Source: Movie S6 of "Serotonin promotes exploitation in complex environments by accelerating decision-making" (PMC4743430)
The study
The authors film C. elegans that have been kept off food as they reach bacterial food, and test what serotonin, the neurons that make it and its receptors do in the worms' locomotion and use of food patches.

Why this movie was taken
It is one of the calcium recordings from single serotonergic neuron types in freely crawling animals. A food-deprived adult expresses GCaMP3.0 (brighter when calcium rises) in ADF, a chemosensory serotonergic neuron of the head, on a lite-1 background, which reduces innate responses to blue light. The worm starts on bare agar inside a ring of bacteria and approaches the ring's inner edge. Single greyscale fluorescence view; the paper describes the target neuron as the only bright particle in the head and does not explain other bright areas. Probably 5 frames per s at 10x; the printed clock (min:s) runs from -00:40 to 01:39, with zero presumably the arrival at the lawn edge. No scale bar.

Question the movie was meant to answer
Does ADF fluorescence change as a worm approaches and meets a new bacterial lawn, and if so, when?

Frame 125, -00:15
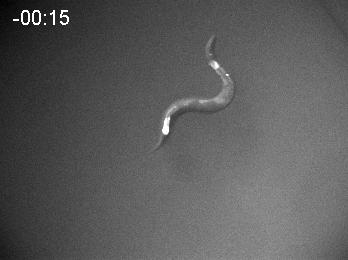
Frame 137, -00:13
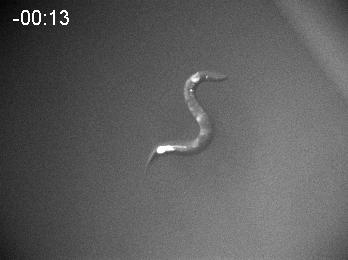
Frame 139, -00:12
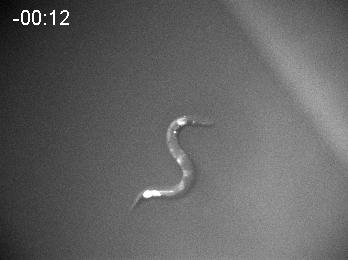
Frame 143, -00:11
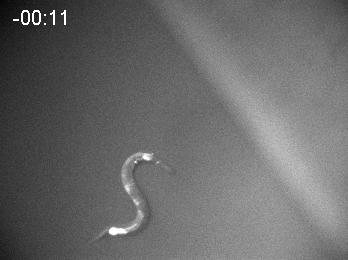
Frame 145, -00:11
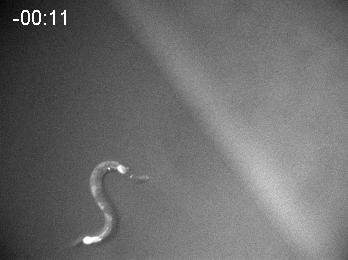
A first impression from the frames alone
ADF candidate brightens in two steps before the nose meets the bacteria. Seen: the point is nearly lost in the head until about -00:18, appears from about -00:17 with the nose over half a body length from the lawn, holds a plateau through head swings, rises again around -00:05 and peaks near -00:01. There is no separate step at contact, and the speck behind the gut stays constant. Inference: ADF is probably driven by bacterial chemicals spreading ahead of the lawn, more strongly near the edge, so it would signal food before contact. Head rotation and the lack of a cell marker remain weaknesses. This directly answers the question posed, but in one animal.

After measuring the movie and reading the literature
Smell neuron lights up before reaching food
In the one worm filmed, a small spot at about the right place for the ADF sensory neuron brightens over the last 9 to 17 seconds before the nose reaches the bacteria and peaks about one second before arrival, which is what the source paper itself reports for ADF.

The question was whether a food-deprived worm's ADF neuron brightens before its nose touches bacteria. This rests on one worm, the only ADF movie, with no red reference channel.

A small spot sits about 12 px ahead of the bright anterior gut, roughly where ADF should lie. Its local contrast is at the level of head texture until frame 113 (about 14-15), then averages 22 over frames 115-131, 31 over 133-171, 46 over 179-189 and 66 over 191-199. It peaks at frame 195, 1.2 s before the printed zero, and reads 55 at contact with no further step. A speck behind the gut shows no parallel rise, which argues against focus or illumination.

Two parts of the reader's description are weaker. First, onset depends on the measure: the contrast mean lifts at -17 s and is continuously above baseline from -14 s, while aperture flux is fitted from about -9 s. Second, two steps fit worse than a ramp that steepens near frame 177-183, with or without head bend included. The spot reads brighter when the head bends to one side. At matched bends both sides are clearly higher late in the approach, but on one side the earlier rise is within scatter. The plateau is therefore partly pose. Distance to the lawn at onset cannot be read.

In the single NSM movie, the head speck does not climb towards contact (21, 18, then 17 units from -5 to +2 s) and rises to 42-46 units 5-20 s afterwards. A faint speck is visible before contact there, so the contrast with ADF lies in timing rather than absence.

The inference that chemicals spreading ahead of the lawn drive ADF is untested here but well supported by the source paper. It says ADF responded up to 25 s before arrival and cites this movie. It plots group means and shows that osm-6 cilia mutants lack the response. ADF, but not NSM, responds to a lawn on the opposite face of the agar. The movie legend states the result. Earlier work had found ADF responding to familiar bacteria.

The pre-contact rise is real in this worm and is the paper's own headline result for ADF. What is left as new is one worm's time course, which cannot separate gradient sampling from viewing angle.

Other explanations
1. Head rotation or bend: modulates the trace (54.1 against 32.5 late) but both sides rise by 149-199. It does blur the onset: on one side the 101-147 rise (16.7±3.7 from 12.9±3.7) is within scatter. About 5% as main cause of the whole rise; a real contributor to the apparent plateau and steps.
2. Focus change: rear speck shows no parallel rise; a visible defocus at frames 41-43 precedes onset. About 3%.
3. Lawn glow or background: measure is locally subtracted, comparison region 3-5. About 1%.
4. The spot is not ADF: position and time course fit, no marker shown. About 5%, and it would not make the result new.

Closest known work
PMC4743430 (source; passages, figures and supplement opened): same result from the same movie, with group means, a cilia mutant and a no-contact control. Left as new: only the time course of this one worm.
PMC3564447 (passages opened): ADF calcium rises to familiar but not novel bacteria, delivered as a stimulus with a cameleon sensor; same neuron and food response, no approach to a lawn.
PMC13044313 (abstract opening only): fasting sensitises ADF to food odours.
PMC4872038 (abstract opening only): dopamine neurons and lawn entry; different cells.

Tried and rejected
First tracker lost the head at the stage jump near frame 50; two scripts returned nothing or failed; replaced by a tail-relative tracker. First rear-speck track drifted, redone by annulus maximum.
Two-step models rejected with and without head bend and on both measures; three steps rejected on contrast only.
My first report said no speck was obvious in the NSM movie before contact; closer crops show a faint one at frames 140-154, so I withdrew that and measured it. Before -5 s the NSM tracker's picks jump about and are not usable.
Aperture flux is noisier because neighbouring gut enters the background ring; it gives a later onset and is reported.

